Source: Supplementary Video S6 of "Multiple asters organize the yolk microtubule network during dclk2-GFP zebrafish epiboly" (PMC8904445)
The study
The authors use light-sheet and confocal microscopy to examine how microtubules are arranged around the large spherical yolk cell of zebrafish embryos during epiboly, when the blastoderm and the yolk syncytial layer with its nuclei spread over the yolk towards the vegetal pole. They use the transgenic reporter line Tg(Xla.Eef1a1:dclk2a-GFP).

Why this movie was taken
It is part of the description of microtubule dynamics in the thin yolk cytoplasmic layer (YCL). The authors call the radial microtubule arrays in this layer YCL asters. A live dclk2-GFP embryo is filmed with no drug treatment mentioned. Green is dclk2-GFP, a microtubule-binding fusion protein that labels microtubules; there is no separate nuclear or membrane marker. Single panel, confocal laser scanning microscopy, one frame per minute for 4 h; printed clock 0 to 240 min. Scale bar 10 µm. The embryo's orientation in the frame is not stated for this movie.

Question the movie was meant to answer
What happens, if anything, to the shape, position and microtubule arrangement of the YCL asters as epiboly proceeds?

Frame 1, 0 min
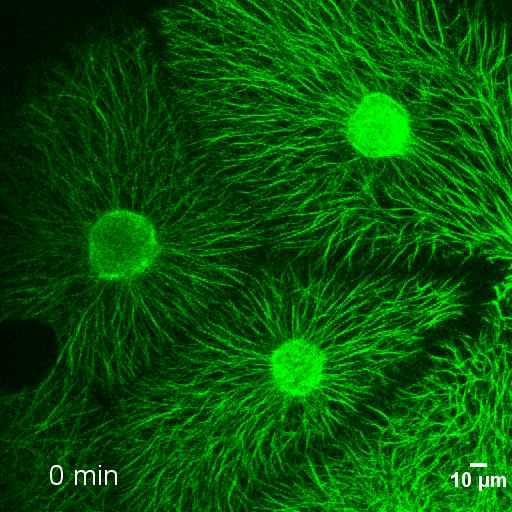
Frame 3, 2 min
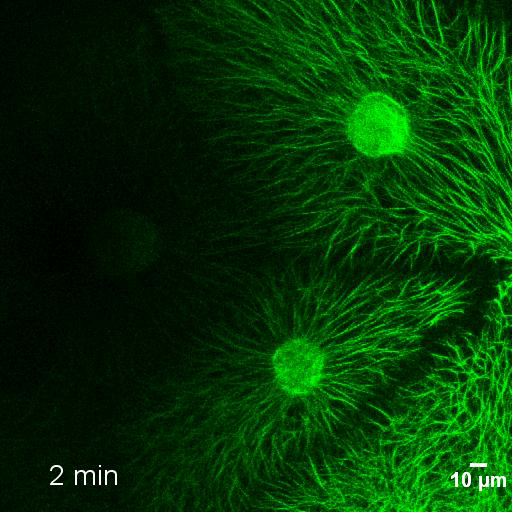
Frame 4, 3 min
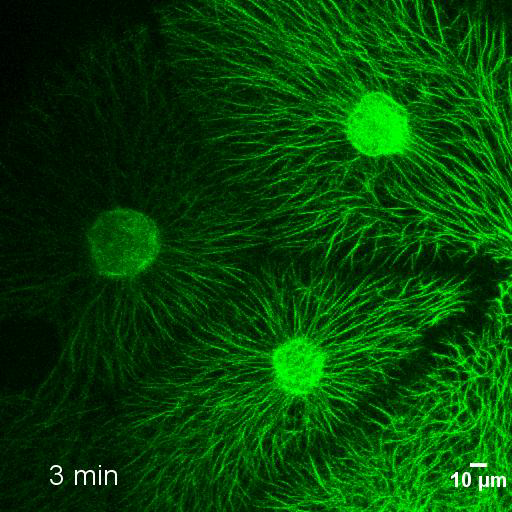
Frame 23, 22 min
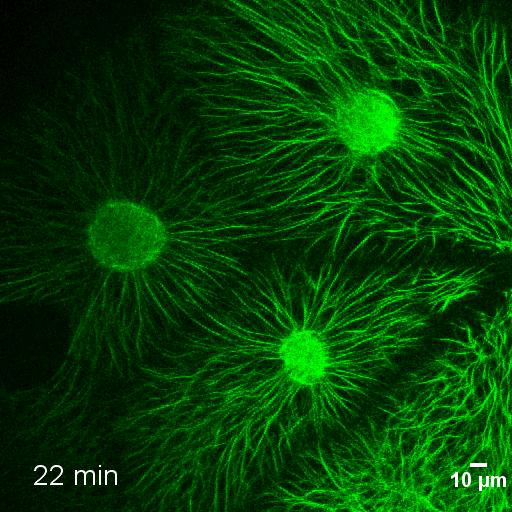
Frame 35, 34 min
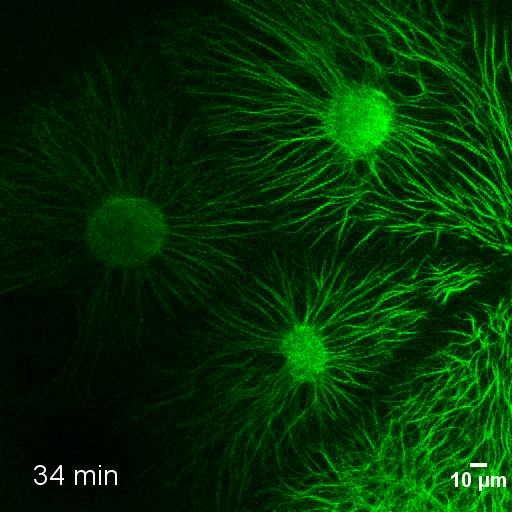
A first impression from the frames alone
Cores pass through similar forms at different times: disc, rimmed shell, fibre cage, tapered brush. Seen: the upper core is a filled disc, then rimmed (about 109-133 min), then a fibre cage (about 137-157 min), then a brush (about 170 min). The lower core is filled at 93 min, shelled at 145-170 min, caged at 178-192 min and tapered by 198-206 min, so roughly 40 min later. The dimmest-earlier core is rimmed first and lost early. The lower core also widens from about 26 to 42 µm. Inference: asters may follow a common maturation programme timed by distance to the YSL margin. Some steps precede visible contact, so a diffusible, mechanical or cell-cycle-like cue could spread ahead of it. A flat section moving through domed pockets could mimic disc, shell and cage.

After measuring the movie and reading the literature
Yolk asters hollow, then stretch, one by one
In one zebrafish embryo, two of three round microtubule clusters on the yolk went from solid-looking to hollow-looking to drawn-out at different times, but focus drift and a third cluster that did not follow mean a shared timed programme is not shown.

The tests that would settle this, a z-stack series of many asters with a nuclear marker, cannot be run on these files. What follows rests on three cores in one embryo.

The yolk asters in this line are domes of microtubules pressed into the yolk. The reader saw cores pass from disc to rimmed shell to fibre cage to brush at different times, and proposed a shared programme timed by distance to the yolk syncytial layer. The full order is present in two of three cores. The upper core gains its rim at 103-107 min and elongates at about 126 min; the lower gains its rim at 131-141 min and is drawn to an apex at about 192-198 min by eye. The lags, about 30 and about 70 min, are not a constant 40. The lower core widens more than reported, 29 to 52 µm. The third core is rimmed from the start, fades, and is rimmed again.

Depth of section is a serious confound. A dim band crosses the field. The upper core's rim rises with its array's brightness (r = 0.94), the lower core's as its array dims and blurs (-0.93, -0.98), and the third core's follows brightness (0.84 overall). Yet at matched array brightness and sharpness all three are more rimmed late than early: 0.97 to 1.29, 1.01 to 1.13, 1.20 to 1.29. One aster in cross-section goes from flat to hollow shell to filled lens, so a real shape change of this kind exists.

A single distance-timed programme fits poorly. The rim-to-stretch interval is about 20, 55-60 and at least 130 min. The lower core was rimmed with picked nuclei about 183 µm away; the upper core's distance at that step is unknown, as no nucleus is resolved then. Stretching came at 86 and 87-92 µm, but this is not a threshold: an aster in another movie kept its ring at about 80 µm (approximate), and bundles toward the syncytial layer in the upper core were strong 25-40 min before it elongated. Cause and any spreading cue are untested.

Most of the biology is in the source paper: flat to half-sphere, central thinning, growing diameter, reorientation on approach, asters of a ring evolving alike, and reabsorption in sequence triggered by the syncytial layer. Fig. 3J-L are stills of this movie; Fig. 4 shows only positions. What is left is per-core timing suggesting that hollowing and stretching are separate steps.

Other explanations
1. Section moving through fixed domes as the main cause of disc/rim/cage in S6 (about 35%). For: dim band, D's return of the rim, U's rim rising with array brightness, L's rim rising as its array blurs. Against: matched-focus comparison, 3 of 3 later-rimmed; S4 cross-sections. Not excluded: a matched array does not prove the same depth within the pocket.

2. Common programme timed by distance to the YSL with a cue ahead of it (about 10%). For: same order in 2 of 3 cores; paper says asters of a ring evolve alike. Against: unequal rim-to-stretch intervals, D rimmed at frame 1, L rimmed with picked nuclei about 183 µm away. U's distance at rim onset is not known, so the distance test is incomplete.

3. Embryo-wide clock (about 5%): cores are out of step by tens of minutes, part of which could be focus.

4. Saturation or bleaching: at most 6% of core pixels at 250 or above, U only, early; brightness recovers. Saturation could flatten a weak early rim in U, but U is still 0.98-1.02 unsaturated at 36-96 min.

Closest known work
PMC8904445 (source, opened): nearest known. Same asters and order (flat, half-sphere, reoriented, reabsorbed), sequential by ring, tied to YSL proximity. Left as new: only per-core timings in three cores and the unequal rim-to-stretch intervals.
PMC12132318 (opened at keyword passages): yolk microtubule bundling in Dachsous mutants; no YCL aster cores in the passages returned.
PMC12912265 (opened at keyword passages): Camsap2a in the yolk; no YCL aster staging in the passages returned.
PMC10284390 (abstract only): asters in zebrafish oocytes, a different stage.

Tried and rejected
First threshold segmentation merged bundles with cores (false aspect ratios); replaced by an edge contour checked by overlay. The U contour leaks after about frame 155 and was not used. L's early aspect-ratio crossings (11-22 min) are a transient oval shape. A dark spot at frame 165 near (237,196) may be a fibre gap; if a nucleus, L's distance is then 125, not 178 µm. Dropped after checking: stretching begins at a common distance of about 90 µm, because S7 aster B kept its ring at about 80 µm and U's bundles form earlier. The automatic scale-bar search in S7 returned nothing, so S7 distances are approximate. L wedge measure not specific. Nucleus search at U's rim onset found none resolved. No duplicated frames. Searches gave no other paper on these YCL asters.

